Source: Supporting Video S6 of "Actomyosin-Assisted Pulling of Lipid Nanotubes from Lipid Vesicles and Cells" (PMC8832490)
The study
The authors build a motility assay in which a surface coated with heavy meromyosin (a soluble myosin II fragment) moves actin filaments when ATP is present. Biotinylated actin filaments are linked through streptavidin to biotin on the outer membrane of lipid vesicles or living cells, to test what the motor forces do to the membrane.

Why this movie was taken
It follows the position of one Jurkat cell (T-lymphocyte line, normally grown in suspension) during the assay. In the cell experiments the membrane carries biotinylated cholesterol. Green is most likely the plasma membrane stained with WGA-Alexa488 and imaged by confocal microscopy near the substrate, as in the related figure, but this is not stated for this movie. Whether the actin was random or aligned is also not stated. The magenta circle and small red line are not explained; they are probably tracking overlays (cell outline and path of its centre). Single panel after an opening title card. Scale bar 10 µm. No clock is printed and the frame interval is not given.

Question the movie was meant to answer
How does the position of the cell body behave over time while the motors act on its membrane?

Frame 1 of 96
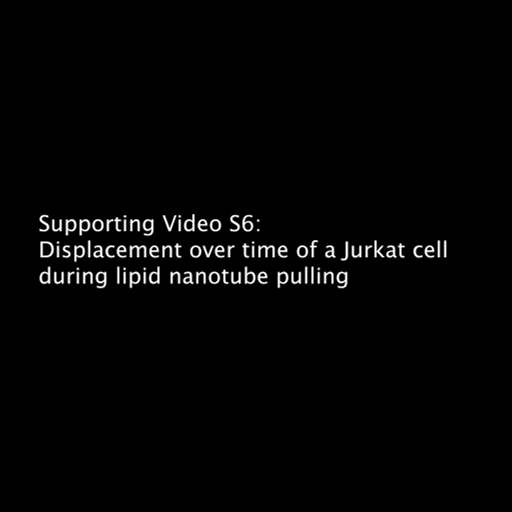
The system is a Jurkat T cell resting on a bed of surface-bound heavy meromyosin, whose heads hydrolyse ATP and drive actin filaments along the coverslip. Some filaments are tied through streptavidin to biotinylated cholesterol in the cell's outer leaflet, so a gliding filament drags on the membrane from outside. In other membrane systems, a point force of roughly tens of piconewtons, set by tension, bending stiffness and attachment to the cortex, draws out a thin tube. One myosin head gives only a few piconewtons, so several heads probably have to share a filament.

The same pull must act back on the cell body. Jurkat cells normally grow in suspension and grip poorly, so the body could be towed, jostled by filaments pulling in different directions, or held still while only membrane flows into tubes. Tracking its position tests how these forces add up, although thermal motion, flow and the cell's own cortical activity could also shift it.

No cell is visible yet: the title card only announces displacement of a Jurkat cell "during lipid nanotube pulling". The starting shape, any existing tubes and the state of the motors therefore remain unknown, and the wording is the authors' description, not evidence of movement.

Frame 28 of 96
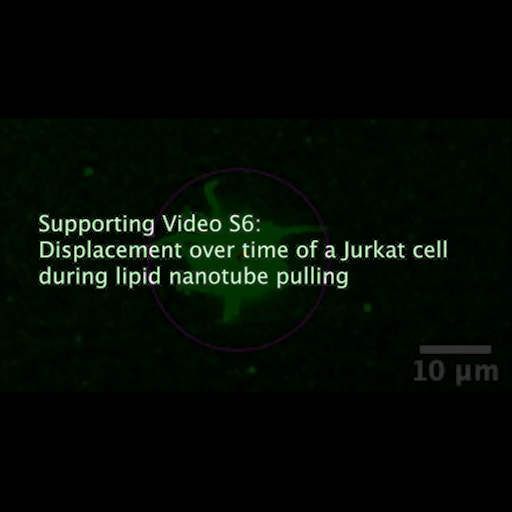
The Jurkat cell first appears already deformed, with its membrane extended in several directions around a body about 14 µm wide. Four main arms reach out from roughly opposite sides, the longer ones about 5-6 µm. This suits several filament groups pulling on separate membrane patches, so their forces on the body could partly cancel. The kinked arm may have followed a filament that turned, or may be slack.

Membrane tubes pulled from other cells are typically tens to a few hundred nanometres wide. These arms look about 1-2 µm wide, more than optical blur alone should add, so some are probably bundled tubes or broader protrusions that still hold cytoplasm and cortex. The cell's own actin could also make such arms, and no filaments are visible to settle it.

Because the cell is only fading in beneath the title, this interval shows no growth or displacement; it sets the starting shape. A bent mark about 1 µm long already lies near the cell centre. If it is the centre's path, it was drawn in advance and cannot describe movement up to this moment.

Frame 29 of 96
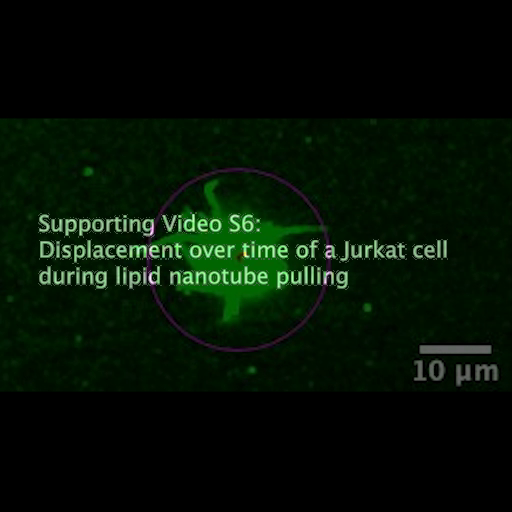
The Jurkat cell's body, four arms and kinked tip are all unchanged, because this view is the same image as the last one, shown more strongly as the title fades: even the background speckle matches. No biological time has passed, so the match cannot tell whether the pulls balance or the motors have stalled. The stronger membrane signal does not mean that membrane has been added or drawn toward the substrate.

The clearer view does show that the arms differ. The two side arms narrow from broad bases, as expected where tension gathers membrane, and probably some cortex, into a pulled extension. The lower arm is blunt and about 2 µm wide, too thick for a single nanotube, so it is more likely a cytoplasm-filled protrusion or a bundle. Short stubs along the upper flank could be small pulled sites or the cell's own microvilli or ruffles; with actin unseen, both remain possible.

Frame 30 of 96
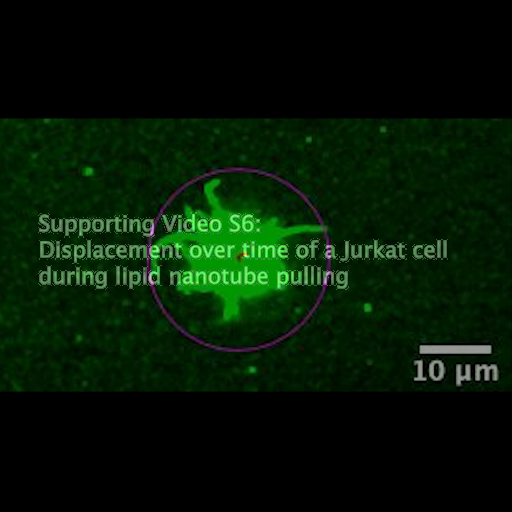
The Jurkat cell rearranges one side arm while its body holds its position, the first real change. Before, that arm ran outward without visible membrane in the gap alongside the body where a limb now lies. It now turns sharply near its outer end and continues for roughly 3-4 µm alongside the flank. The title hides parts of the arm, but this gap is clear of it in both views, so fading alone does not explain the new limb. The arm may have folded or grown, or a part lying above the focal plane may have settled onto the substrate.

The hook is informative because a tube under tension should straighten between its base and the point being pulled. To stay bent, it probably has a second hold at the corner, for example another linked filament on the myosin bed, unless it is slack or stiffened by the cell's own actin. A filament that turned while gliding could lay membrane down in this way.

The body outline and tracking circle have not shifted measurably, so membrane can be redirected locally without towing the cell.

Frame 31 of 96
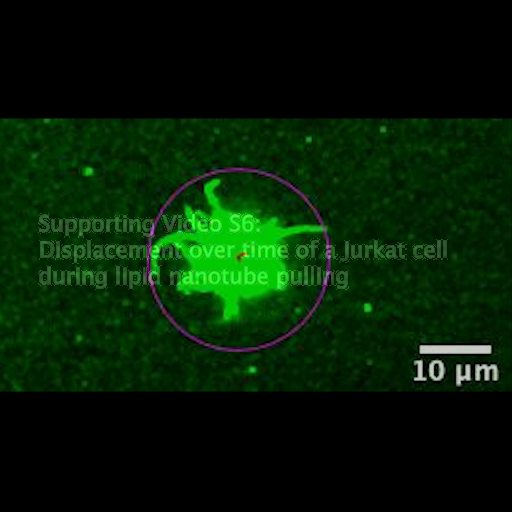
The Jurkat cell shows no movement or remodelling because this view repeats the preceding image: its body, all four arms, the small upper stubs, the hooked tip and even the background speckle match. Its membrane signal rises evenly as the title fades, so this is not membrane recruitment. With no biological time passing, the steady hook cannot show that it is stable under load, nor the steady body that motor forces balance.

The bent mark near the cell centre is about 1 µm long and has looked the same since the cell appeared. If it is the centre's path, it probably covers the whole recording and was drawn on every image, which would mean the body wanders only about a micrometre.

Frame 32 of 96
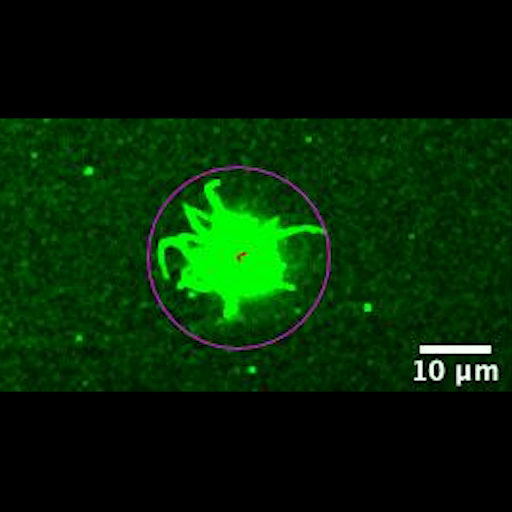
The Jurkat cell's arms now rearrange further while its body stays nearly in place. The hooked arm draws about 1 µm closer to the body, its outer limb swinging inward. The opposite arm goes from nearly straight to gently arched, with little change in reach. The body edges and lower arm hold, and the tracking circle shifts about 0.3 µm away from the lower arm. All its later moves should be read with care if, as seems likely, its position is rounded to steps of this size.

The hook's corner is therefore not fixed to the coverslip, as I had suggested. A filament holding it may have glided or slipped, or the arm may be partly slack and drifting. The arch fits lost tension or a sideways pull; the cell's own actin could also bend both.

On the upper flank, two strands now meet at one pointed tip, probably two extensions gathered at a shared pull site, though the title may have hidden part of this. Local forces seem to move thin extensions without towing the much larger, probably surface-held body.

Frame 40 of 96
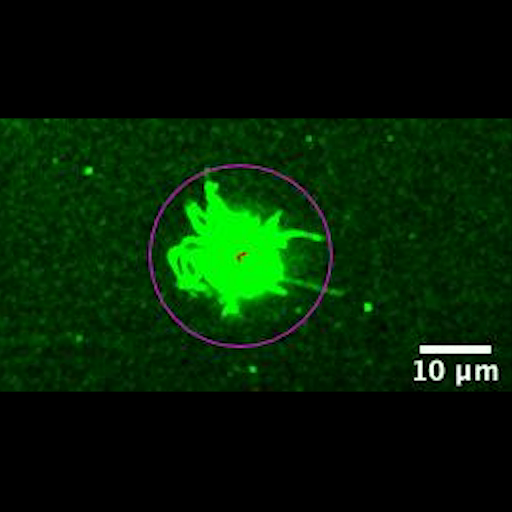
The Jurkat cell now draws out what looks like a true membrane tube, while its body stays nearly in place. From the flank below the arched arm, a thin, straight extension reaches about 3.5, then 7, then 8.5 µm in three successive images, dimming as it lengthens. Straightness suggests tension, and the faint signal suggests far less membrane per length than in the thick arms. Its outer end stays brighter than its shaft, perhaps because the shaft arches above the focal plane before meeting the substrate, or because membrane has gathered along the pulling filament. A filament gliding on the myosin is the likely puller, since the tip keeps advancing away from the cell, but with actin unseen, a cell-driven filopodium remains possible.

A fainter thread briefly reaches 4-5 µm beyond the upper arm, then is mostly gone; it may have lost its hold and recoiled, or left the focal plane. The hooked arm folds inward until its tip meets the flank, closing a loop, as expected for a slack or released extension.

The tracking circle shifts about 0.4 µm, which this refolding could cause without the body being towed.

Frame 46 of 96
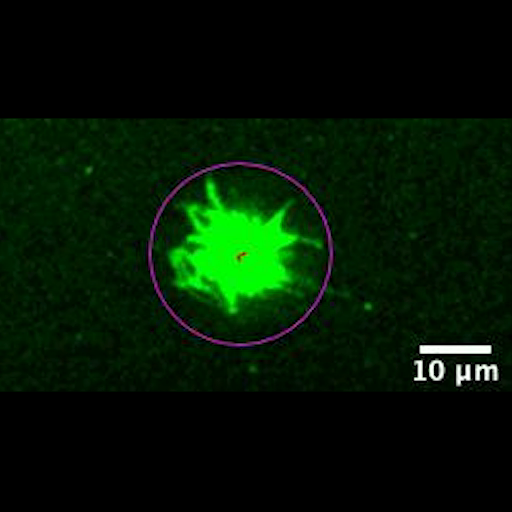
The Jurkat cell keeps extending and rearranging its membrane, but its body is not towed: the tracking circle shifts only about 0.2-0.3 µm. On the upper flank opposite the hooked arm, a short stub sharpens and sends out a fine tip, gaining roughly 2-3 µm. A cone narrowing into a thread suggests tension concentrated at a point, probably from a gliding filament, though a filopodium could look similar.

The arched arm below it straightens, its tip swings sideways by about 1 µm, and its outer part thins above a tapered base. This fits renewed tension or a redirected pull. The long tube has nearly stopped advancing, so its filament may have stalled or met an equal membrane force. The tube then fades almost from view, but nearby debris dims too, so bleaching or focus change could hide it without retraction.

The upper and lower arms also look slimmer; my earlier width estimates were probably inflated by saturated signal, weakening the case for thick, cytoplasm-filled arms.

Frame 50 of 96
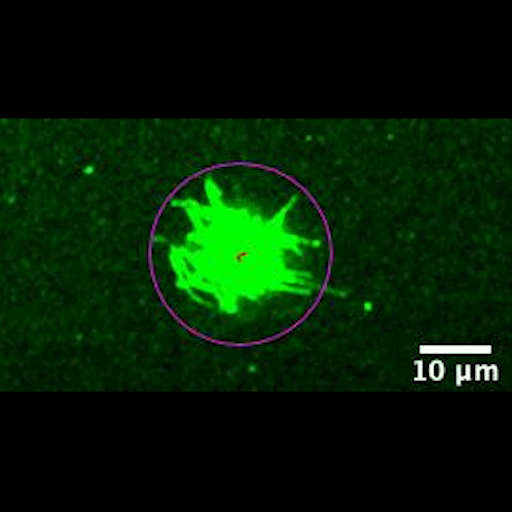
The Jurkat cell keeps feeding membrane into thin extensions without its body being towed: the tracking circle and body edges hold still. On the upper flank above the hooked arm, a forked stub sends a fine thread about 2-3 µm outward. The neighbouring upper arm broadens into a leaf shape without lengthening, perhaps because two tubes lie side by side or membrane has flowed into it. Both changes begin before the membrane signal and surrounding debris brighten together, a jump that probably reflects refocusing or rescaling.

The brighter view reveals a short thread just beyond the corner of the folded hooked arm, not yet visibly joined to it. It was absent in earlier bright views, so it is probably a new tube whose inner part is out of focus. Fine strands also run from the fold to the lower arm, perhaps membrane held at both ends.

The long tube reappears with its tip almost where it was, so its earlier fading was not retraction; its puller has probably stalled or become anchored. Beside it lie several nearly parallel strands about 3-4 µm long, which suggests locally aligned filaments, though a row of filopodia remains possible. Opposing pulls may partly cancel, but adhesion could also hold the body.

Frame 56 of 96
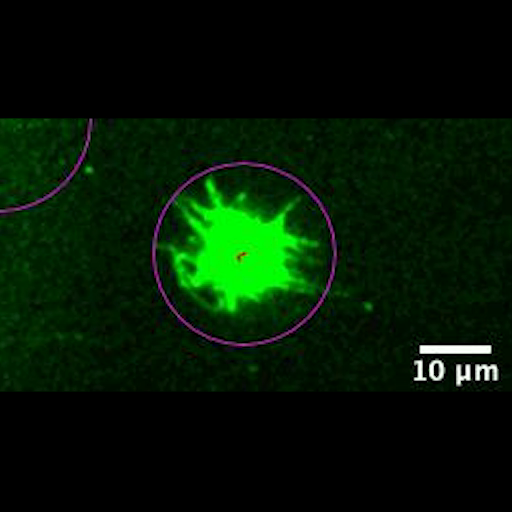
The Jurkat cell rearranges the tension in its extensions, with little sign that its body is towed. On the upper flank above the hooked arm, the kinked fork resolves into two nearly straight, parallel strands. They were probably held at a shared pull site that parted or slid, so each now lies along its own line of pull. The leaf-shaped upper arm slims to a rod while its tip stays put, as expected if two side-by-side tubes coalesced or membrane flowed back. Just beside it, a short stub about 1-2 µm long becomes distinct even as the overall signal falls, so it is probably a new pulled tube or filopodium. The thread outside the hooked arm becomes continuous with its corner, so it is now seen to arise from the cell. Between the arched arm and the long tube, a faint new streak appears in the last image. The long tube and parallel strands dim along with debris, so their retraction is not established.

The tracking circle shifts about 0.5 µm away from the hooked arm, but the bright core of the body moves only about half as far, so signal loss on the near flank may bias it. A second circle without a visible cell adds caution. The unchanged central line looks like a whole-movie path, under 2 µm across.

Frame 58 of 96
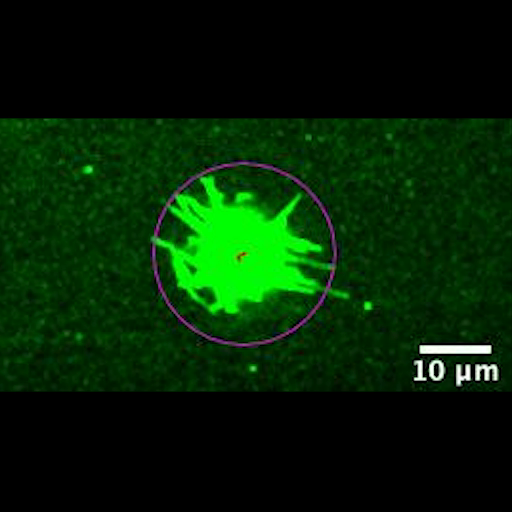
The Jurkat cell adds a new extension beside the long tube while keeping most of those it had, and its body is not towed: the body and tracking circle hold position. Where only a faint streak lay before, a straight strand about 5-6 µm long now runs between the arched arm and the long tube. No strand was there in the earlier bright view, so this is probably growth rather than unmasking, though its exact start is hidden by the dim phase. A gliding filament could draw it this far in one step; a filopodium remains possible.

Debris brightens along with the membrane, so the general thickening of the other strands reflects focus or contrast, not membrane inflow. The long tube returns at about 8 µm with its tip almost where it was, so its puller is probably still stalled or anchored. The hooked arm's corner carries a straight thread about 3-4 µm long on the opposite side.

Above the hooked arm, at least three strands are present, two meeting near one tip, which weakens my earlier idea that a shared pull site had parted. The small upper stub now looks like a flattened patch with only dimmer signal between it and the flank, perhaps bent or joined out of focus; its release was not seen. Extensions around the rim still allow opposing pulls to cancel, though adhesion remains an alternative. The second circle has vanished, so it was probably a false detection.

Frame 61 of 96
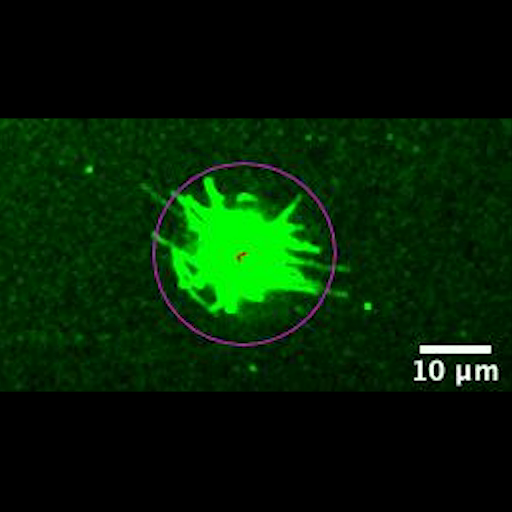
The Jurkat cell puts out more membrane on two nearly opposite sides, while its body and tracking circle do not measurably move. Above the hooked arm, the lowest strand of the fork is replaced by a much fainter thread on nearly the same line, reaching about 5 µm beyond the old tip. A gliding filament probably stretched the strand into a thin tube, spreading little membrane over a greater length. Because the inner part is barely visible, the strand could instead have broken and been carried outward.

Across the cell, the new strand beside the long tube gains about 2 µm, reaching roughly 8 µm. Both advances happen between one image and the next, and the last image is then simply repeated, so nothing here shows whether the tips later stopped. Both happen as the overall signal falls, so brightening cannot explain them, which confirms that this strand is growing. The long tube's tip stays put, so extensions on one side advance independently. Opposed pulls could partly cancel, though adhesion may still hold the body.

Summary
Surface-bound myosin fragments glide actin filaments powered by ATP, and filaments linked to the Jurkat membrane can pull it into tubes. Actin is not visible, so the pullers are inferred. Times are frame numbers: no interval is given, and each image is shown for two frames, so the movie holds only about 17 separate images.

The cell appears around frame 28 already deformed, with four main arms. By frame 30 one side arm has gained a hooked limb, which folds onto the flank by about frame 36 while the body stays nearly in place. Between frames 36 and 40 a thin, straight extension grows to about 8.5 µm, the best candidate for a pulled tube. Its tip then shifts less than about 1 µm through frame 61, so its filament is probably stalled or anchored. By frame 50 a thread lies beyond the folded arm's corner, joined to it by frame 54. A new strand appears beside the long tube around frames 56-58 and reaches about 8 µm by frame 60, while a fork strand on the opposite flank extends about 5 µm. The lower arm shortens slightly. Signal jumps around frames 50 and 58 reflect focus or contrast. The recording ends at frame 61; only blank frames follow.

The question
Largely answered for this one cell: the body stays nearly in place while its extensions move by several micrometres. The tracked centre ends about 1.2 µm from its start, under a tenth of the body's width, moving first away from the lower arm, then toward the long tubes. It moves in steps of about 0.3 µm, probably single camera pixels. Debris on the coverslip drifts about 0.2-0.3 µm, so the true net shift is nearer 0.9-1 µm, and changing arms may account for part of that. The central line matches the circle's successive centres, so it is the path over the whole movie. In a companion recording, a lipid vesicle, which has no cortex, wanders over about 2 µm, also small. The movie cannot distinguish balanced pulls from adhesion, gives no speed, and has no ATP-free control.

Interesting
1. The long tube stalls while a neighbour starts and grows (frames 54-60). Each tube may have its own filament, myosin number or membrane-cortex attachment. The stall is fairly certain, its cause is not. In epithelial cells, weakening ezrin's membrane-cortex attachment lowers tether force from about 58 to 46-50 pN (PMC4592969), so attachment could plausibly set where a tube stops. Label actin and vary myosin density or cortical attachment.

2. By frame 61 the longest threads lie roughly along one axis, within about 30 degrees, on opposite flanks. This could reflect aligned actin, making opposed pulls cancel; confidence is moderate. Compare aligned with random filaments, and block the cell's own actin assembly beforehand to exclude filopodia. Cutting the tubes on one side with a laser should make the body recoil if tension, rather than adhesion, holds it.

3. A small stub on the upper flank, distinct from about frame 52, looks like a flattened patch by frame 58, with a dimmer gap to the flank that fades further by frame 61. It could be membrane tearing off or a tube whose neck is out of focus; confidence is low. Z-stacks would show any connection, and bleaching the patch would test whether lipid still flows in from the cell.

